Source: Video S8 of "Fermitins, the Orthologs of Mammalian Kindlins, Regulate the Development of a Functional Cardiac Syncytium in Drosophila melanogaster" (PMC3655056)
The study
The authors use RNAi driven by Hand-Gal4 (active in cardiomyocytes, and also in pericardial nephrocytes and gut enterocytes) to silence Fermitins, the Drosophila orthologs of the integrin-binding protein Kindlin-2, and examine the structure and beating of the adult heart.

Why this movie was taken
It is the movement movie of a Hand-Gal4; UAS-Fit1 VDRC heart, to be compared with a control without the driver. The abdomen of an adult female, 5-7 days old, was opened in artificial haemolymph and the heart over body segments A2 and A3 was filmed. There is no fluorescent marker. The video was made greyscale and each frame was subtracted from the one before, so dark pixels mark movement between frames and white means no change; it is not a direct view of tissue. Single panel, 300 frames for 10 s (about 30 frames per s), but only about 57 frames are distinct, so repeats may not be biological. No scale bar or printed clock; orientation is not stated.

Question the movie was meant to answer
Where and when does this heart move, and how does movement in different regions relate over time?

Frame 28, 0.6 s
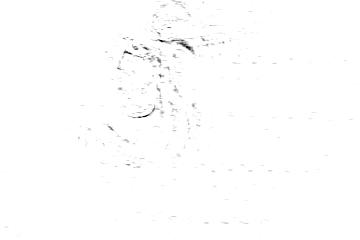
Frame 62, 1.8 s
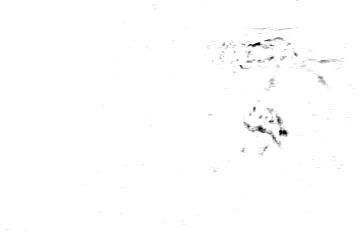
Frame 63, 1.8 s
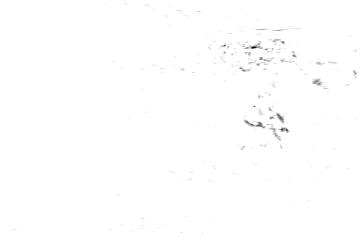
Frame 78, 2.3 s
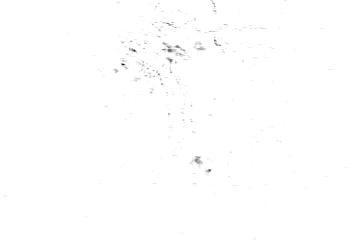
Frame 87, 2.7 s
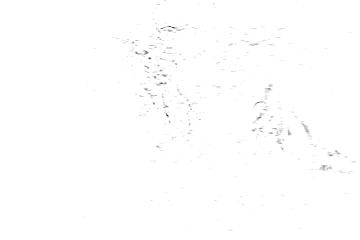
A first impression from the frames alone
The twitching flank leads nearly every distal contraction, so it may be an ectopic pacemaker with erratic conduction. The notes favour separate pacing, but the listed times hide an order. The flank moved at about 0.5, 1.3, 2.3, 4.8, 5.0, 7.2, 7.6 and 8.9 s. The second region's strokes (1.8, 4.9, 7.8 s) and five of the third stretch's six (0.9, 2.7, 5.0, 7.3, 9.0 s) each began within about 0.5 s after a flank movement. Only the third stretch's beat at 6.0 s lacks this lead. The flank was also first in each multi-region episode (2.3-2.7, 4.8-5.4, 7.2-7.8, 8.9-9.0 s). The times come from the frames and notes. Inference: a small group of cardiomyocytes may fire often, with an impulse that reaches distant cells late, variably or not at all. The delays vary widely, the 0.5 s window was chosen after seeing the data, and nothing visible crosses the tissue between, so chance remains possible.

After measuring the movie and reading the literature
One twitching patch often precedes distant heart contractions
In ten seconds of one fruit-fly heart whose muscle cells have come apart, a small patch twitches within half a second before eight of nine contractions further along, but the delays vary widely and the statistics are borderline, so it is untested whether the patch drives them.

Not shown, and not testable on these films: that the flank causes the distal beats. The one other informative heart came out against a lead.

A healthy fly heart contracts almost as one muscle. When both Fermitins are silenced, its cardiomyocytes separate and, the paper says, remain myogenic but lose synchrony. Is this heart a set of unconnected oscillators, or does the flank still lead the rest?

The first reader's event list is accurate. The raw film S7 shows the same heart, aligned frame by frame. Two separations recover the same four moving units: the beaded region, the flank, the second region and the third stretch. Eight of nine distal strokes begin within 15 frames after a flank stroke; the third stretch's beat at frame 186 does not. Seven of eight flank strokes are followed. The flank is not first in the film's opening cluster, where the beaded region moves at frame 10.

Is this more than chance? The answer is borderline. Sliding the flank's events around the film gives p=0.010. The beaded region and a fifth patch, which the reader did not list, show no lead (p=0.79, 0.67), nor does the reverse order. The result survives five detection thresholds. But correction over three possible leaders and the window gives 0.03, over all pairs of five units 0.18. Ten-frame jitter, which keeps the heart's bouts, gives 0.065, and continuous traces give about 0.25. The test finds a planted loose lead about two times in three, so ten seconds is too short to decide.

The pacemaker reading goes further than this. Delays range from 2 to 14 frames, whereas the control's regions share a zero-frame lag. The second region fires at intervals of 91 and 83 frames while the flank is erratic, though two intervals prove little. No onset is seen in the middle gap, but little texture there could reveal one. Movement cannot tell an impulse from stretch or shared excitability.

It did not repeat: S16 has two blocks with no lead either way. S3, of the same genotype, beats mostly as one unit and is uninformative.

The paper reports asynchrony (mean R2 0.34 against 0.81) with a same-time correlation that cannot detect a delayed lead; I found no lag analysis there. Talin depletion gives asynchronous larval myocytes, and ectopic beats are known in ageing fly hearts. The order is real in this clip of one heart. A driving flank is possible but unlikely, about 15%. Minutes-long recordings, or pacing or ablating the flank, would decide.

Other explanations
1. Flank as ectopic pacemaker with erratic conduction (about 15%). For: order, one-way asymmetry, 7/8 F events followed. Against: no fixed latency, unfollowed F at 156, unled C at 186, continuous traces not significant, p=0.18 over all pairs, not repeated in S16. No above-noise onset in the mid gap, but that area has little texture, so this is weak evidence. Movement is not voltage.

2. Shared bouts: the heart has active and mostly quiet stretches (about frames 93-128 and 204-218). For: +/-10-frame jitter that keeps bouts gives p=0.065. Against: A shares the bouts yet does not lead (p=0.79); +/-15 to 20 still gives p=0.018-0.006.

3. Mechanical triggering by stretch (within the 35%). For: F and B lie on the same upper wall, and the strip between moves a little with several F strokes. Against: A moves a larger area but precedes only 3/9 distal strokes. Untested.

4. Passive tugging or template leakage. Against: distal strokes start after F, at separate sites, with their own relaxations, in raw and difference films.

5. Frame repeats, splice or drift. Against: no exact repeats; S7 and S8 align at lag 0. An odd double A stroke at frames 26-31 remains unexplained.

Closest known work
Nearest: PMC3655056 (opened): same heart; reports asynchrony and myogenic cells after Fermitin loss. Left as new: only the flank-first order in this one clip, statistically borderline.
PMC4482443 (opened at matching passages): Talin depletion makes larval fly hearts appear to fibrillate from asynchronous contraction of myocytes; the authors suggest synchrony needs cell contact. No leading patch in the passages read.
PMC4087024 (opened at matching passages): calcium imaging of ectopic beats and asystoles in old fly hearts at the conical chamber, a putative pacemaker. No spatial lead between uncoupled patches in those passages.
PMC4032615 (opened; no match to asynchron/synchron/ectopic/pacemaker/Fermitin): ILK and beta1-integrin in cardiac ageing; related pathway only.
Not opened, search abstracts only: PMC5684290 (model: the more stable cell, not the faster, sets rhythm, a caution against irregular F as driver); PMC4637158 (simulated ectopic foci in poorly conducting tissue); PMC10891142 (simulated uncoupled myocytes linked by fibroblasts, with possible delays or block).

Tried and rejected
Smoothed continuous cross-correlation: no significant lead for any pair in S8 (p>=0.25); the unsmoothed version does find the control's zero-lag synchrony. Fixed conduction delay: rejected, lags 2-14 frames. A or the fifth patch as leader: no support. Distal regions leading F: no support. F leading A: 5/9, window-corrected p=0.09-0.15, not supported. Repeated-frame artefact: rejected for exact repeats. One quadrant-R2 calculation failed with a slicing error and was redone. S16 tested as a replicate: negative, though its tissue layout differs.

